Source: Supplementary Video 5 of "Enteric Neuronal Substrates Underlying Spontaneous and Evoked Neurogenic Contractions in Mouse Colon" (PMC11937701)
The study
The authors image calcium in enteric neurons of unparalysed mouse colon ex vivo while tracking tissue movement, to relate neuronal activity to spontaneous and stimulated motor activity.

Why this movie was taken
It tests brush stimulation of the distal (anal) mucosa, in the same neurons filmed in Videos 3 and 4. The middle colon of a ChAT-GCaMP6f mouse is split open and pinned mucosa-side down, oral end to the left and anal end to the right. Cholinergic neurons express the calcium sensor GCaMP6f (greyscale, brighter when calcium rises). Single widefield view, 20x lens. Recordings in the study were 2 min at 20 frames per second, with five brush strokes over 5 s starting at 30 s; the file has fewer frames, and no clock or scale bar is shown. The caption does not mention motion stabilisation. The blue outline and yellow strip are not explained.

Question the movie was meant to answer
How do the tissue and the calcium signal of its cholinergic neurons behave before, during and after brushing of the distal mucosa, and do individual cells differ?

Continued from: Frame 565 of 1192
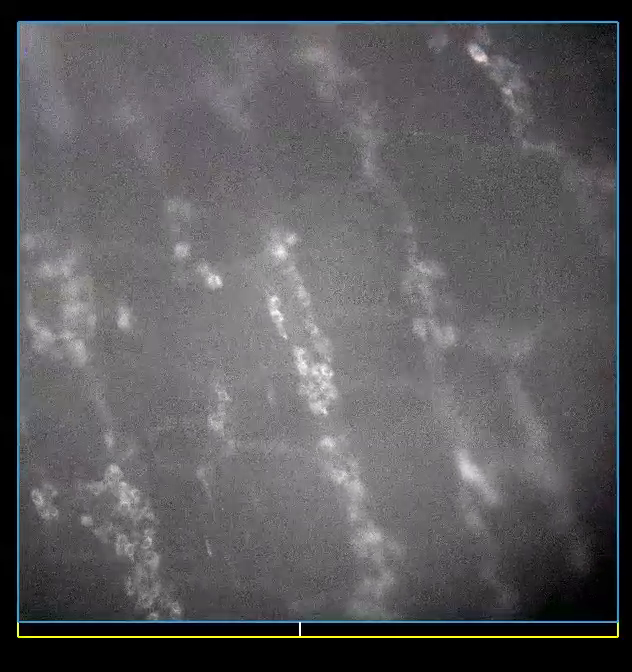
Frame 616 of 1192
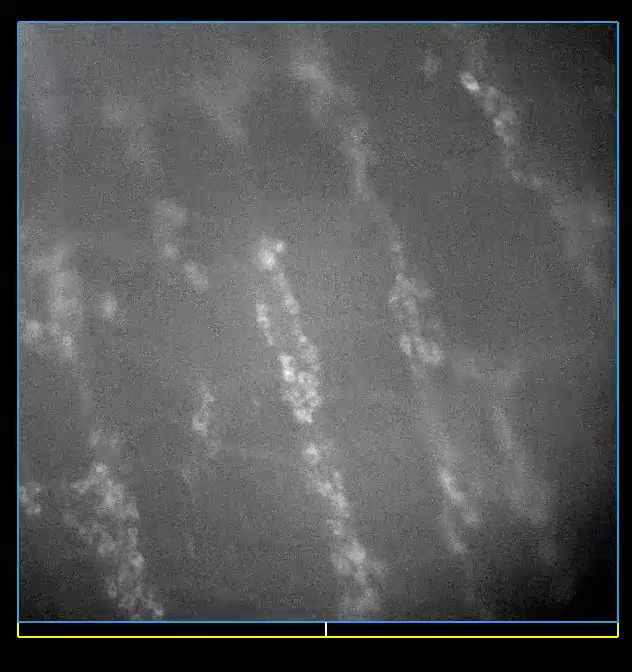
The network's burst has largely subsided, and the muscle begins to let go with little visible cholinergic firing. Over about 5 s, if the file spans 2 minutes, the long-lasting bright cell in the small cluster fades to near its neighbours' level, though its blurring again leaves focus as a partial cause. The elongated bright spot in the anal-side ganglion holds for about a second, then dims, ending narrower and sharper. Falling calcium is therefore likely, which strengthens the earlier view that its rise included real firing. The neuron at the anal-side edge dims midway and partly recovers, so sporadic firing or focus remains possible there.

The plexus drifts about one cell width orally. The far half of the central ganglion lengthens by a few percent while the half nearest the side branch stays short, so relaxation seems to start unevenly. In roughly the last second, anal-side ganglia move about half a cell to a cell width along the circular axis, while oral-side neurons end slightly displaced the other way. That shear also fits unequal relaxation, although renewed pull from outside the view, or returning myogenic activity, could contribute.

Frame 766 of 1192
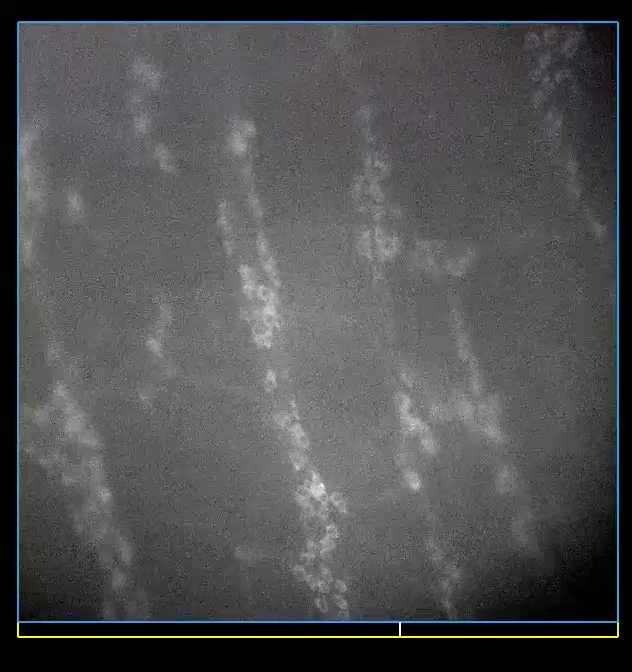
The circular muscle is now relaxing, at least within the view. Over about 15 s (if the file spans 2 minutes), neurons along the central ganglion spread apart by roughly 15%, and neighbouring ganglia lengthen too. Oral-anal spacing changes by only about 3%, so this is re-lengthening along the circular axis, not magnification, and it undoes much of the earlier shortening. It favours the unequal-relaxation reading of the previous shear.

The lengthening is not smooth. Most comes in the first 6 to 7 s, the ganglion then re-shortens by about 4% around 73 to 75 s, and it lengthens again by the end. A brief backward slip interrupts the slide toward the side-branch end, which nearly stops in the last seconds, leaving the plexus four to eight cell widths along the ganglia and two to three orally. The slide probably reflects recoil or pull from beyond the field; the brief re-shortening may be a myogenic beat or residual tension.

No coordinated cholinergic burst accompanies either the lengthening or the re-shortening. Many central neurons resolve as rings, and the few brighter cells persist without clear flashes. Waning excitatory drive would explain relaxation; largely unseen inhibitory neurons may assist. The anal-side neuron that brightens at its ganglion's end leaves the dark corner, so recruitment is doubtful.

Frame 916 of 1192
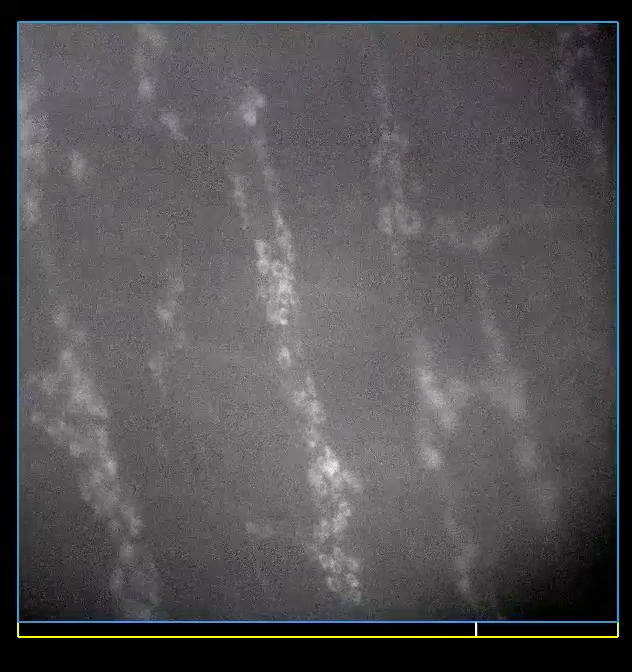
The muscle goes on relaxing, more gently and now along the gut axis too, while its rhythm returns and the cholinergic neurons stay near baseline. Over about 15 s (if the file spans 2 minutes), neurons along the central ganglion spread apart by only about 2% more, whereas oral-anal spacing grows by roughly 3 to 5%: anal-side ganglia move more than a cell width anally and oral-side ones only about half. Longitudinal muscle is therefore probably lengthening, although tilt may contribute. This anal drift begins after the first few seconds and partly undoes the earlier oral drift.

The plexus also moves about two cell widths further along the ganglia, and it does so through repeated small swings, about one every 4 s. That is close to the pre-brush pace, so the same myogenic ripple has probably re-emerged, again without matching flashes.

No neuron clearly flashes. The brightest central cell persists, probably through high sensor content or steady calcium. Anal-side neurons soften and dim together while oral-side ones become better resolved, as expected from tissue tilting through focus rather than coordinated silencing or firing.

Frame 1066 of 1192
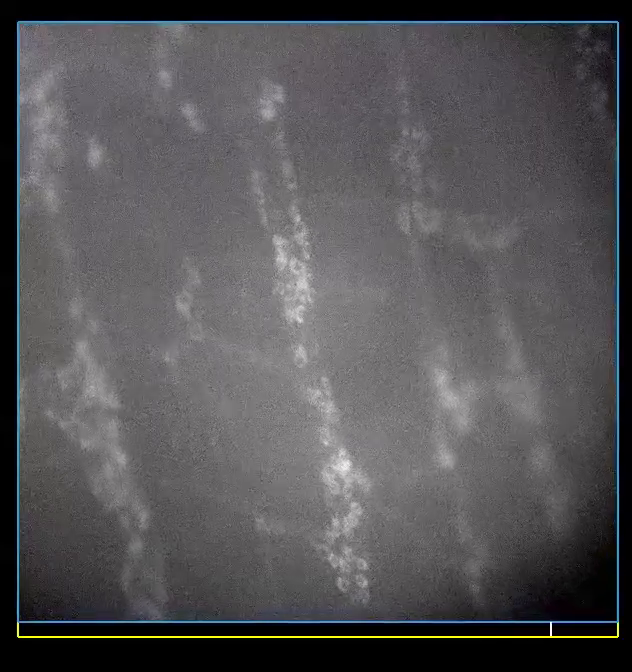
The muscle has almost finished re-lengthening, and the tissue is carried along nearly rigidly while its cholinergic neurons stay near baseline. Over about 15 s (if the file spans 2 minutes), spacing along the central ganglion and between oral- and anal-side ganglia changes by only about 1%. The plexus drifts about a cell width anally, with a turn of 1 to 2 degrees. Uneven residual tension or recoil outside the view could produce this without local contraction.

The ganglia also keep swinging along the circular axis, up to about a cell width at first and then more weakly, about once every 4 s. This continues the rhythm that returned during relaxation and supports myogenic ripples.

No neuron clearly flashes, and the brightest central cell persists. One isolated oral-side neuron ends brighter, but it also looks crisper, so focus is as likely as calcium. Nearby ganglion cells soften while some central rings sharpen, as tilt would produce. The brush-period network has thus not visibly re-fired.

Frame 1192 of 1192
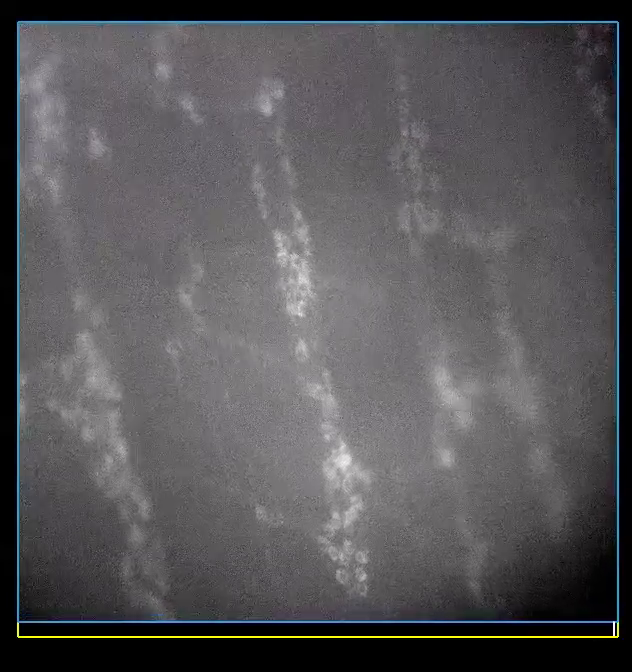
The muscle is back to small rhythmic movements, with its cholinergic neurons still near baseline. The oral-side ganglion swings up to about a cell width along the circular axis and back roughly three times, about once every 4 s if the file spans 2 minutes. That resembles the pre-brush pace and strengthens the case for returning myogenic ripples. The central ganglion moves less, so the motion is not purely rigid. Spacing within it hardly changes, so re-lengthening is essentially over.

No neuron clearly flashes. The isolated oral-side cell resolves into a ring with a thin process, favouring focus over calcium for its earlier brightening.

Overall, the brush period brings no visible volley and the ripple runs straight through it. Several seconds later the tissue slides anally, then a few neurons fire, then the circular muscle shortens locally, and a broader wave of neurons joins during that shortening. Firing fades before tension does. The first cells fire before local shortening and may help drive it; the later ones may sustain it or sense it. One unmarked trial cannot prove that brushing caused the contraction.

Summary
The colon's myenteric plexus, lying between the two muscle layers, controls motility; here GCaMP6f reports calcium in its cholinergic neurons. Assuming the file spans 2 minutes, the ganglia swing every 4 to 5 s, resembling myogenic ripples, while neurons stay near baseline. The swings run unchanged through the expected strokes (about 30-35 s), with no collective response; one anal-side neuron brightens just afterwards. From about 40-41 s the tissue slides anally. A few scattered neurons fire from about 42.5 s, and from about 44 s the ganglia shorten along the circular axis, eventually by roughly a fifth, consistent with circular muscle contraction. From about 46.5 s a broader wave recruits many neurons in the oral-side and central ganglia, peaking near 48-50 s. Firing then fades while shortening continues to about 55 s; most cells are near baseline by 62 s. The plexus re-lengthens, mostly by 77 s with one brief re-shortening, swings again about every 4 s, and finishes within a cell width of its starting position with the same bright clusters. Acetylcholine release is a plausible driver of the contraction but was not measured.

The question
The movie answers partly. Before brushing (frames 1-229), tissue ripples gently and neurons look quiet. During the expected strokes (about frames 298-348), neither a volley nor a contraction is obvious, whereas brushing the oral side of the same field lights up more than a dozen cells at that time. Afterwards the order is slide (from about 403), first firing (about 423), local shortening (about 437), a broad wave of firing (about 465-499), fading (499-616) and re-lengthening (616-1066).

Individual cells clearly differ: a few fire early and for seconds, many join in the later wave and fade sooner, and others stay unlit. Motion and focus limit onset times and counts for every cell. The strokes are unmarked and this is one trial, so the movie cannot show that brushing caused the response, although the first slide goes toward the brushed end.

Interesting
The slide precedes visible cell-body firing, but that firing precedes local circular shortening by about a second (frames 403-442). The early neurons may drive the circular contraction, sense the slide, or be recruited by a circuit active outside the view. Confidence in the order is moderate to high, in cause low. Blocking muscle contraction while brushing, then stretching the paralysed tissue, would help separate these.

Firing comes in at least two stages, then wanes before shortening ends (frames 465-550). The broad wave is unlikely to be focus alone, because some cells brighten while blurred and dim while sharpening. Muscle force may outlast spiking, or unseen neurons may sustain it. Confidence is moderate. Simultaneous muscle-calcium, force and wider neuronal imaging could test this; blocking nitrergic transmission would test whether inhibitory neurons hasten the later relaxation.

Small rhythmic swings persist through brushing and return during relaxation, without matching flashes, yet are hard to see during the large contraction. They deform the tissue as well as shift it, and their pace is near the roughly 15 per minute of colonic pacemaker cells (PMC7806270). Myogenic pacemaking may continue beneath neural drive or be interrupted by it. Confidence in the swings is high, in their origin moderate to low. Tetrodotoxin, interstitial-cell imaging and control of bath movement would test this.

